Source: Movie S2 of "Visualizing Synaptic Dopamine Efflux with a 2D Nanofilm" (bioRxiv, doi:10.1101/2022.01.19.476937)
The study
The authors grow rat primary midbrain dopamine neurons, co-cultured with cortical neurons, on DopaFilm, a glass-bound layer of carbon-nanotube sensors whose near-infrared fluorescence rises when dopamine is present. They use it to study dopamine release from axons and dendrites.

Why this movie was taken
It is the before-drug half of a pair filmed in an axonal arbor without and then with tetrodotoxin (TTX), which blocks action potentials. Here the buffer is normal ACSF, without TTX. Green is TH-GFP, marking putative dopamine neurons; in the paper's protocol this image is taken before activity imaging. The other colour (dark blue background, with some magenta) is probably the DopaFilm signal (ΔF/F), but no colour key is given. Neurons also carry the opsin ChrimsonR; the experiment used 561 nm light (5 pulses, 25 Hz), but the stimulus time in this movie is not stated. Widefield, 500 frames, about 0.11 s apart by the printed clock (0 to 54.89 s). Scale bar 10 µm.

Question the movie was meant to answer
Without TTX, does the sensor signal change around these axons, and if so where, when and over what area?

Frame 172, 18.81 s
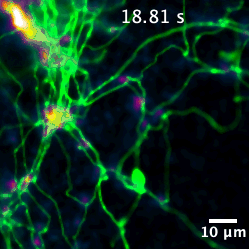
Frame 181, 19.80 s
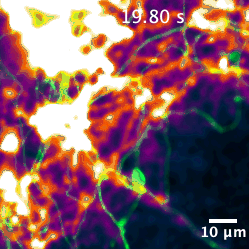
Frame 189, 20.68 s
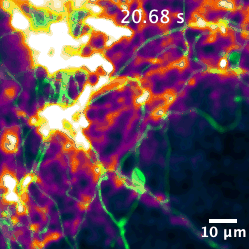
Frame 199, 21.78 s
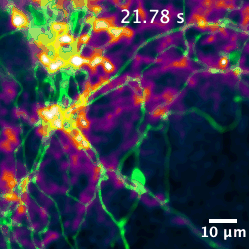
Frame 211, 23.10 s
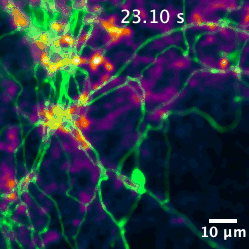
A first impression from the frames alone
Micrometre-scale evoked hotspots last for seconds although the same film can lose a bright local signal in well under a second. Seen: after each volley, hotspots about 2-4 µm wide fade in place over several seconds and stay distinct from neighbours a few micrometres away (21.78-24.42 s and 35.64-39.16 s). The local source beside the fascicle can go from strong to undetectable within about 0.5 s (53.79-54.34 s). Established: freely diffusing dopamine should blur micrometre-scale gradients within a fraction of a second. Inference: slow sensor unbinding alone does not easily explain the lasting hotspots. That leaves prolonged asynchronous release, dopamine held in tight clefts between axon and film, or a film whose gain varies from place to place over a smooth dopamine cloud. Only the first two would be new biology. The argument weakens if the local source is a moving process rather than dopamine.

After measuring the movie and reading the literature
Dopamine hotspots may partly trace uneven film
In one film of dopamine axons, small bright spots stay visible for seconds after release, and part of that lasting pattern seems to come from a sensor film that responds unevenly, but the one test that would settle it, a uniform dopamine wash of the same field, is not available.

What cannot be tested comes first. Telling uneven film from local dopamine needs a uniform dopamine wash of this same field, on raw data. It is not available; nor are uptake block or EGTA. The cause is therefore inferred, from one field and two volleys.

After each of two volleys, spots mostly about 3-4 µm wide stay distinct while the field fades over seconds. At 104 sites picked at 21.8 s the median spot-to-surround ratio stays at 1.20-1.35 in volley 1 and 1.19-1.29 in volley 2. This is not universal: about a quarter of sites have lost their contrast by 25.1 s. The fine pattern returns in volley 2 with r=0.77 (nulls -0.14 to -0.04).

A film of uneven gain would explain a repeating pattern, and two results favour it. The pattern continues beyond 4 µm from detectable GFP, at lower contrast. It also resembles the quiet-frame pattern in 5 of 5 clean windows (r 0.26-0.50), although a stricter regression is weak (0.23-0.28, with quiet maps agreeing at only 0.13). The authors' wash of another field is mottled too (Fig S2A).

Other results go against gain alone. Contrast is higher on GFP. In volley 2, which was not used to choose sites, peaks decay more slowly than troughs (5.1 versus 4.4 s, overlapping), as lingering release or trapping would give; volley 1 shows the opposite (4.9 versus 5.3) but shares frames with the selection. In Movie S1, 29 release sites fade to a median ratio of about 1.05, and at a similar mean signal the mottle is about half as strong. I therefore give film gain about 50%, with cleft trapping and late release together about 35%.

The comparison with the fast local source is weak. It vanishes within about 0.6 s in the event followed, but moves 2.8 µm in four frames, lies over blurred GFP, and continues in changing places and shapes in TTX. It may be a moving sensor-coated object, which is inferred. Thirty TTX events elsewhere halve in a median 0.66 s, which makes a seconds-long sensor off-time less likely, but the largest, clipped events last 1-3 s, so slow unbinding after heavy release is not excluded.

Hotspots of this size lasting seconds are already in print: preprint Figs 4 and S5, the eLife version, tau 3.83 s (37, 39), and nearest, a 2026 study with 2.43 µm spots and tau 10.57 s (38). What is left is a caution: late hotspot maps on this film should be checked against its response to uniform dopamine.

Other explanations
(a) Dopamine held in tight clefts, about 18%. For: contrast higher near GFP, stable positions, volley 2 taus. Against: mottle away from GFP; similar pattern in quiet frames (though trapped basal dopamine could do this). GFP-negative neurites are invisible here.
(b) Prolonged asynchronous release, about 17% as main cause of the lasting contrast. For: volley 2 peaks outlast troughs, ratio rises at some sites, eLife version reports post-stimulus deflections read as release checked by DAT. Against: median ratio nearly flat over 104 sites; mottle off-axon.
(c) Slow sensor off-rate or rebinding, about 10%. For: the largest TTX events decay over 1-3 s; the film's off-time was not measured here. Against: smaller TTX events halve in 0.4-0.7 s; early contrast is lost in S1 and volley 2.
(d) Clipping, palette or look-up-table error as main cause, about 5%. It explains rising ratios at the brightest sites, but the pattern is measured in unclipped pixels.

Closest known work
Nearest: PMC13632744 (Sci Adv 2026; opened, passages): DopaFilm hotspots 2.43 ± 0.91 µm with tau 10.57 ± 4.85 s. Same: micrometre hotspots lasting seconds on the same film. Differs: mouse cultures, electrical stimulation, no test against quiet-frame pattern seen.
PMC9363124 (eLife version; opened, passages): axonal tau_off 3.83 ± 0.8 s, nomifensine effect, late deflections. Same: seconds-long hotspots at boutons. Differs: no gain test seen; figure supplements read as captions only.
PMC11791356 (NIRCat, iPSC neurons): search result, not opened.
Left as new: only a caution, from one field, that late fine pattern partly resembles the quiet pattern.

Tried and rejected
First decoder run gave no output (20), replaced by table lookup (21). S3 event script crashed (24), rerun (25). Rising ratios at clipped sites not used. Withdrawn on re-check: the quiet window r=0.62 (contains evoked f173); the claim that taus match in both volleys (volley 2 does not); the claim that S1 fully blurs within 0.4 s, since many S1 sites clip at 40% then. An S1 site that never clips (136,27) goes 2.17, 1.56, 1.27 in 0.33 s and 1.09 by 1.8 s; the median of 1.05 holds later when sites are unclipped. Also withdrawn: that S3 events were shown to lie on GFP processes; that was not measured. S3 has a different display scale, so only timing was used.

